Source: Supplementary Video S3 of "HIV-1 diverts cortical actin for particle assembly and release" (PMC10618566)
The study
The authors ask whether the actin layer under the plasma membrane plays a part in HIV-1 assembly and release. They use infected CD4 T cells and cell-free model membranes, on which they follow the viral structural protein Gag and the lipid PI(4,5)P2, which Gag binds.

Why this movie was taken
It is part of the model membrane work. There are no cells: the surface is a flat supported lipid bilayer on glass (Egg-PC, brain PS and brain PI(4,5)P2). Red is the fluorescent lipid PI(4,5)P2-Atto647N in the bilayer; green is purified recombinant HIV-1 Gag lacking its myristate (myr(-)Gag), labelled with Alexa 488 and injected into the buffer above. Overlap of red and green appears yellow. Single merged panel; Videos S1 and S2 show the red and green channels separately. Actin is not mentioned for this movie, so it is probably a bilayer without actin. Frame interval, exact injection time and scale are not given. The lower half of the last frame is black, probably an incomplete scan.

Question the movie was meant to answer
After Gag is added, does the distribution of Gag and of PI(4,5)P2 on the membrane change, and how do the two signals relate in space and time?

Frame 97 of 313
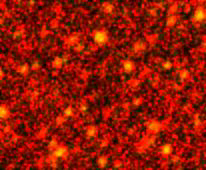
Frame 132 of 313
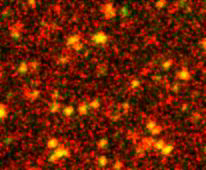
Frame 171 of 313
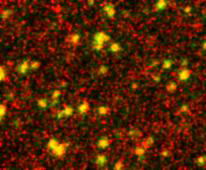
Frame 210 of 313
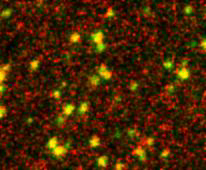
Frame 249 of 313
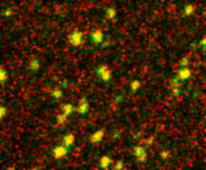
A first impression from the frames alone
Some assemblies look lipid-first: a PI(4,5)P2-rich, Gag-poor spot slowly becomes Gag-rich. Seen: the large upper cluster carries strong Gag within about 10-20 frames of onset. Its left neighbour is a lipid-dominated, Gag-poor patch around frames 97-107, intermediate at 116-134, and strongly Gag-positive only later (about 232-249). In frames 72-97 the lipid pattern as a whole also turns blotchier, with lipid-rich spots that carry little Gag. Inference: there may be two routes, fast Gag nucleation that traps lipid, and slow filling of existing or newly formed lipid enrichments. The second route would complicate a simple reading that Gag always makes the lipid cluster. Limits: Alexa 488 sensitivity is unknown, Gag below detection could already be present, lipid dimming makes the Gag-to-lipid balance rise by itself, and a small Gag cluster could have moved onto the patch.

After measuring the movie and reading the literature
Most lipid-first spots were there before Gag
At the cluster in question viral Gag protein and the lipid PI(4,5)P2 appear together, with Gag building up more slowly than at its neighbour, and several of the lipid spots that seemed to come first were already on the membrane before Gag was added.

When HIV-1 Gag meets a PI(4,5)P2 bilayer, does it gather the lipid or fill patches already there? The first reader suspected filling at the left neighbour of the large upper cluster. S1 and S2 are the separate channels of this same field, so order can be measured, but in one field only. An inert lipid dye and a second field are missing; the test that could be run, a two-group onset lag, came out against a second route.

The difference between the two clusters is seen. After correcting for clipped red and bleed-through, the left cluster carries 0.18 units of Gag per unit lipid at frame 88 against 1.19 for the large one, closing to 0.89 against 1.12 by frame 143. The order is not: lipid and Gag cross their noise thresholds within a frame of each other. Gag there is about a third of its late level at frames 95-99 and most of the way by 143, not 232. Two readings point the other way, lipid ahead as a fraction of plateau and a brief lipid rise at frame 76; the first is distorted by clipping. Why Gag starts sparse at this site is untested.

Across 60 sites with both onsets, 38 fall within 5 frames, 12 are lipid-first and 10 Gag-first. The ten sites with the strongest lipid before injection seemed clearly lipid-first (median +7.5 frames). Removing the pre-injection map abolishes this (-1.5 against 0, p 0.23), and their Gag starts no earlier or later than elsewhere. They looked lipid-first because the lipid was there in frames 1-36, and it stands out more as the surroundings dim. Of 15 such old maxima, 4 become lastingly Gag-rich, 6 stay essentially Gag-free and the rest are transient or weak. Being Gag-free is no commoner there than at random positions, so avoidance is not shown either.

Not everything fits. A lipid-first tail remains after correction (13 sites against 5), and pre-injection lipid weakly predicts where Gag appears (r 0.18-0.26; 7 of 15 maxima at frame 107 against 0.20 of random positions), an enrichment gone by frame 210. Extra local membrane would explain this as well as affinity would.

The paper gives endpoint colocalisation and cluster density, without timing (Supplementary Figs 8-10). Both models are in print: Gag makes its domains (PMC5180241), and Gag also targets existing ones, though unmyristoylated matrix prefers free PIP2 (PMC8262684). What remains is a practical caution for this field: some PI(4,5)P2 spots visible after Gag were there before it.

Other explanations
1. True lipid-first filling at some sites (about 12%; about 8% at L). For: residual tail 13 v 5; the pre-injection map predicts Gag; 4 of 15 old maxima become lastingly Gag-rich, including the strongest, (184,75). Against: group lag disappears after map removal and Gag onset is no different there; 6 of 15 maxima stay essentially Gag-free; more local membrane would give the same correlation.

2. Hidden Gag first: oligomers below detection gather lipid (about 35% as the reason for L's low early Gag:lipid). For: onsets tie, the ratio climbs 0.15 to 0.89 over frames 84-143, and Gag clusters PIP2 without a regular lattice. Against: no measurement here shows it.

3. Display effects (contribute, over 90%; not sufficient alone). Red clipping and falling background turn the merge from orange to yellow. Against as sole cause: 6-fold Gag-per-lipid difference at frame 88 after clip correction.

4. A Gag cluster moved onto the patch (about 10% for the rise, more for late frames). For: sub-spot (79,46) merges with L by about frame 232 and clusters move. Against: the L peak stays at (72-73,39-40) through the main rise, frames 91-163.

5. Injection defocus made the blotches: rejected, the pattern precedes it.

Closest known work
Nearest: PMC8262684 (Wen et al. 2020; opened in passages). Gag proteins target pre-existing PIP2 clusters and further enrich PIP2, in GUVs/LUVs with cation-induced nanoscopic clusters; unmyristoylated MA preferred free PIP2. Same two-route idea. Different here: myr(-)Gag, optically resolved spots of unknown nature, per-site timing.

PMC5180241 (opened in passages), Sci Rep 2016: Gag generates PIP2/cholesterol nanoclusters and does not partition to existing domains. The mostly simultaneous onsets agree with it.

PMC9142974 (opened in passages): review, same conclusion.

PMC11406925, PMC5495570, PMC4946900: abstracts only; none states lipid v Gag onset order in its abstract.

Left as new: only the per-site timing in one field, and the count of 15 old lipid maxima by their later Gag.

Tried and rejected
Lag shift at pre-existing spots as evidence for a second route (median +7.5 v -2, p 0.0002): my own first reading; it disappears once the pre-injection map is removed.
Two-component fit to log Gag/lipid at frame 90 (BIC 25 v 98): not used, values floored at 0.02 create a spike.
Fraction-of-plateau timing at L: suggests lipid lead, but lipid is clipped.
Whole-field lagged correlation of present lipid with future Gag: symmetric.
Bleed-through as the green at L: slope 0.078 measured before injection and subtracted; the offset is not strictly proportional under defocus (green 13 to 2.6 while red halves).
Old maxima as Gag-avoiding: not shown. 6 of 15 with centre Gag >15 in under 5% of frames compares with 0.57 of random positions.
Sites were chosen from later peaks and some clusters move, so extreme lags (-77, +228) are not kinetics.

